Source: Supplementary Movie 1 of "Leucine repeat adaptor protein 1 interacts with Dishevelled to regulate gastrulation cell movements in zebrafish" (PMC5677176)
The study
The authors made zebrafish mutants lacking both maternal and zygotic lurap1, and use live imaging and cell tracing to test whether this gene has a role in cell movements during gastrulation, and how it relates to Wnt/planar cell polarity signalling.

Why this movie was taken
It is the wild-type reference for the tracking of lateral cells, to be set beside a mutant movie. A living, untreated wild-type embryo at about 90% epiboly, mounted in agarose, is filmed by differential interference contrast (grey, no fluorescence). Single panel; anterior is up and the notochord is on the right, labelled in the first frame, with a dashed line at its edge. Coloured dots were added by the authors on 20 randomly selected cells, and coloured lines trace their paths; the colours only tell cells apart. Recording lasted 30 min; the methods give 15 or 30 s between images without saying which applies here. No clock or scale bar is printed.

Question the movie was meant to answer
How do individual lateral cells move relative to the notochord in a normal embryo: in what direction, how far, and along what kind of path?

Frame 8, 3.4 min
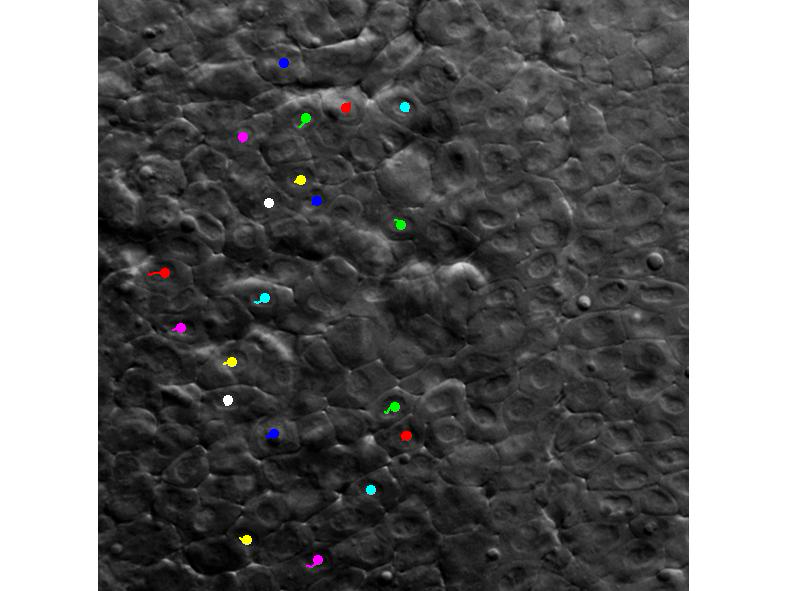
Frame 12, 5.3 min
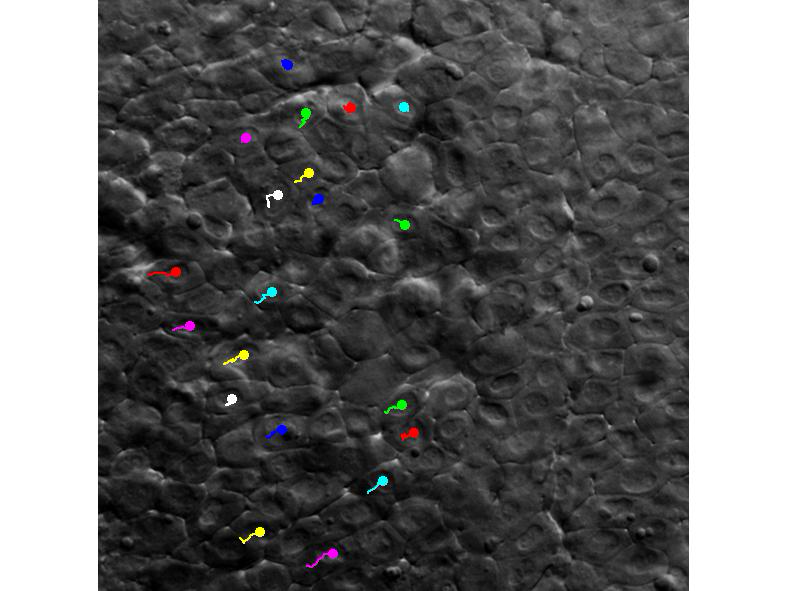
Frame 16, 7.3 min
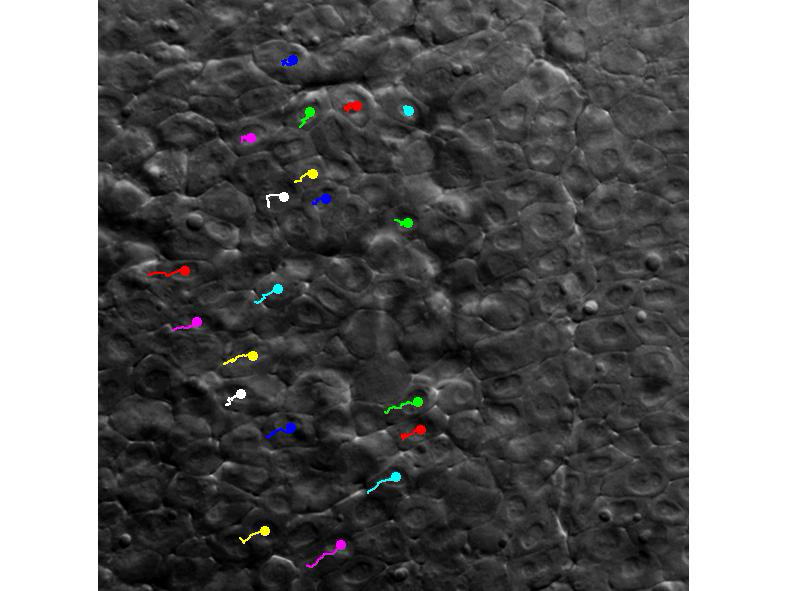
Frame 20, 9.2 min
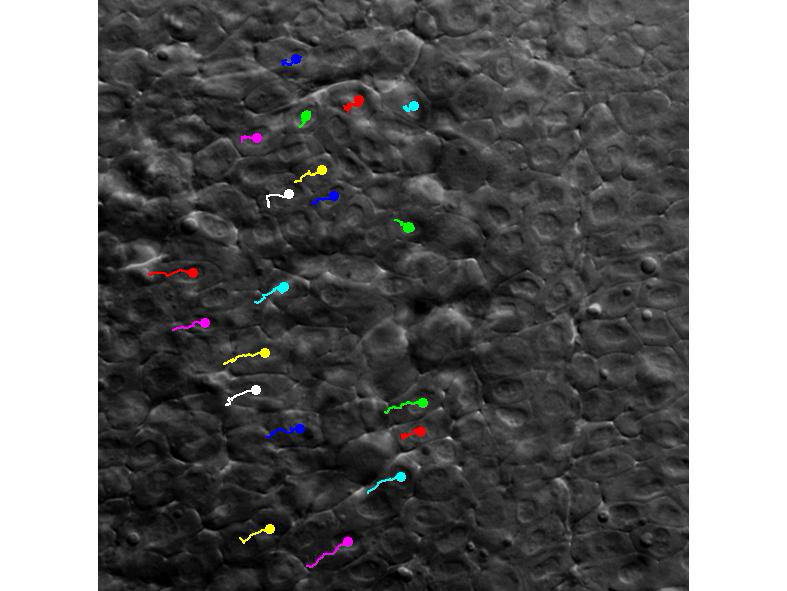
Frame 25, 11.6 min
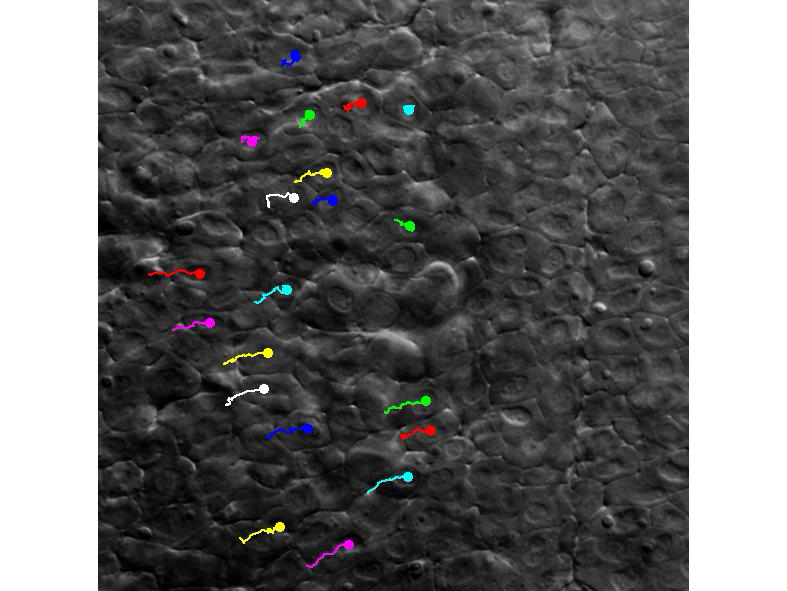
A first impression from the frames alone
Unchanged overall length hides anterior lengthening and mid-level shortening along the axis. The end-to-end length of the tracked group barely changes, so the notes conclude that it does not extend. Comparing first and last marks by level gives another picture. The anteriormost cells shift anteriorly while the cells at the rear of the anterior group stay or slip posteriorly, so that part lengthens by more than a tenth. The stretch from there to the posterior medial pair shortens by roughly a tenth, because the mid and posterior cells shifted anteriorly. The frames therefore suggest extension beside compression within one lateral field. Whether the compressed zone thickens, sends cells to another depth or shears past its surroundings is inference.

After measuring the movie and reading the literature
Anterior flank lengthens; shortening behind is patchy
Beside the notochord of one normal zebrafish gastrula, the front third of the filmed side tissue lengthens by about a fifth in half an hour, while the stretch behind it shortens by 6-8% in the marked cells but, in the unmarked tissue, only in its far-lateral part, so an unchanged total length hides uneven stretching.

Limits first. There is one wild-type lateral movie, one focal plane and no z-stack, so repeat in the wild type, tissue layer and thickening could not be tested. The general form of the mid-level shortening came out against the claim in the unmarked tissue.

During late gastrulation, cells beside the zebrafish notochord move towards the midline while the axis lengthens. The first reader noticed that the 20 marked cells keep their head-to-tail span, yet seem to lengthen in front and shorten behind.

The marks agree. The span goes from 501 to 504 px, the anterior group lengthens 20-25%, and the stretch from the medial anterior cell to the posterior medial pair shortens 7-8%. Of mark pairs at least 40 px apart, 22 of 24 anterior pairs lengthen and 39 of 43 middle pairs shorten. A bend fits better than uniform strain (0 of 500 permutations).

Dense flow, with marks masked, supports the two halves unequally. In front, 37 of 37 columns lengthen, by 15-20% on average and steadily over time. In the middle only the far-lateral columns shorten as a group, by about 6% (13 of 13), against 5 of 24 nearer the midline. Following the same tissue backwards gives the same answer, and a synthetic movie with +18% and -7% was recovered in every column. The method would therefore have seen a general shortening. Four nearer marks do shorten, so marks and dense flow disagree there, which depth mixing or the choice of cells could explain. The shortening occurs mainly in the first half.

Curvature gives at most 0.3% in a spherical model. The far-lateral patch widens about 12% with area nearly kept, while the adjacent middle column loses about 18% of area; these noisy values point in different directions on thickening.

Anterior lengthening recurs in 2 of 2 other lateral movies, the mutant and the rescued mutant. A shortened middle patch occurs in 1 of 2, the rescue, in a different column; the mutant middle lengthens.

The paper plots only convergence for lateral cells and reserves extension by level for the notochord (Fig. 2, Supplementary Fig. 5). The nearest known result, light-sheet strain maps, already reports inhomogeneous strain with AP expansion restricted to a dorsal equatorial band.

I judge the anterior gradient real and ordinary, and the shortening real in one far-lateral patch of one embryo but not general. The mechanism is untested. Nuclear tracking in z-stacks of several wild-type embryos would decide; uniform far-lateral strain would refute the remaining reading.

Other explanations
1. Curvature or rolling: at most 0.3% apparent strain for the axial shifts modelled (radius 350 um assumed; about 0.193 um/px read from the Fig. 2 bar). Excluded as main cause, though true tilt was not measured. In-plane rotation does not alter axial spacing to first order.
2. Choice of marked cells makes a patchy middle shortening look general: about 40%. For: dense lateral and medial columns are flat, and the synthetic control shows they would have registered -7%. Against: far-lateral dense tissue and marks agree.
3. Focus or layer change, marks and patches sampling different depths: single plane, cannot be excluded; a bright oblique boundary lies between the first mark and the next row. It could also explain why four nearer marks and the dense columns disagree. About 25% for a material contribution.
4. True axial compression with thickening or cells leaving the plane: about 15%; needs z-stacks, which do not exist here.
5. Shear past the notochord: rear notochord patches move posteriorly up to about 65 px while far-lateral tissue at that level moves about 20 px anteriorly. Present, but shear alone does not shorten axial spacing.
6. Splice or repeated frames: only the static first four frames; no effect.

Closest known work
Nearest, opened: PMC8481280, whole-embryo light-sheet strain maps in zebrafish. Same: from 8 to 10 hpf dorsal mediolateral compaction with AP expansion 'restricted to an equatorial band' around the dorsal half, and deformation called inhomogeneous. Differs: multicell domains over the whole embryo; no local shortening of far-lateral tissue beside an extending stretch in the passages read (its supplementary maps were not opened). Left as new: only the fine-scale patch, in one embryo.
PMC12227548 (opened by keyword): opposing flows and local AP compression in the anterior neural plate before internalisation. Same kind of neighbouring zones; differs in being at the midline, in the forebrain and earlier.
PMC4022452 (opened by keyword): neural plate convergence and mesoderm; no AP strain map found.
PMC12509490 (abstract only): hindbrain neural plate convergence without AP elongation, later stage.
PMC7612712 (abstract only): presomitic mesoderm elongation by compaction-extension, later stage.

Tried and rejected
First colour tracker found only white dots, replaced in a check. Full-resolution optical flow gave no output, replaced by correlation windows. The hinge test on marks was not significant in mutant (p 0.60) or rescue (p 0.94); some of their tracks have low match scores (minimum 0.41). The first reversed run binned by final position and gave a weaker far-lateral shortening; repeated on the same tissue it agreed with the forward run. Curvature rejected as main cause.

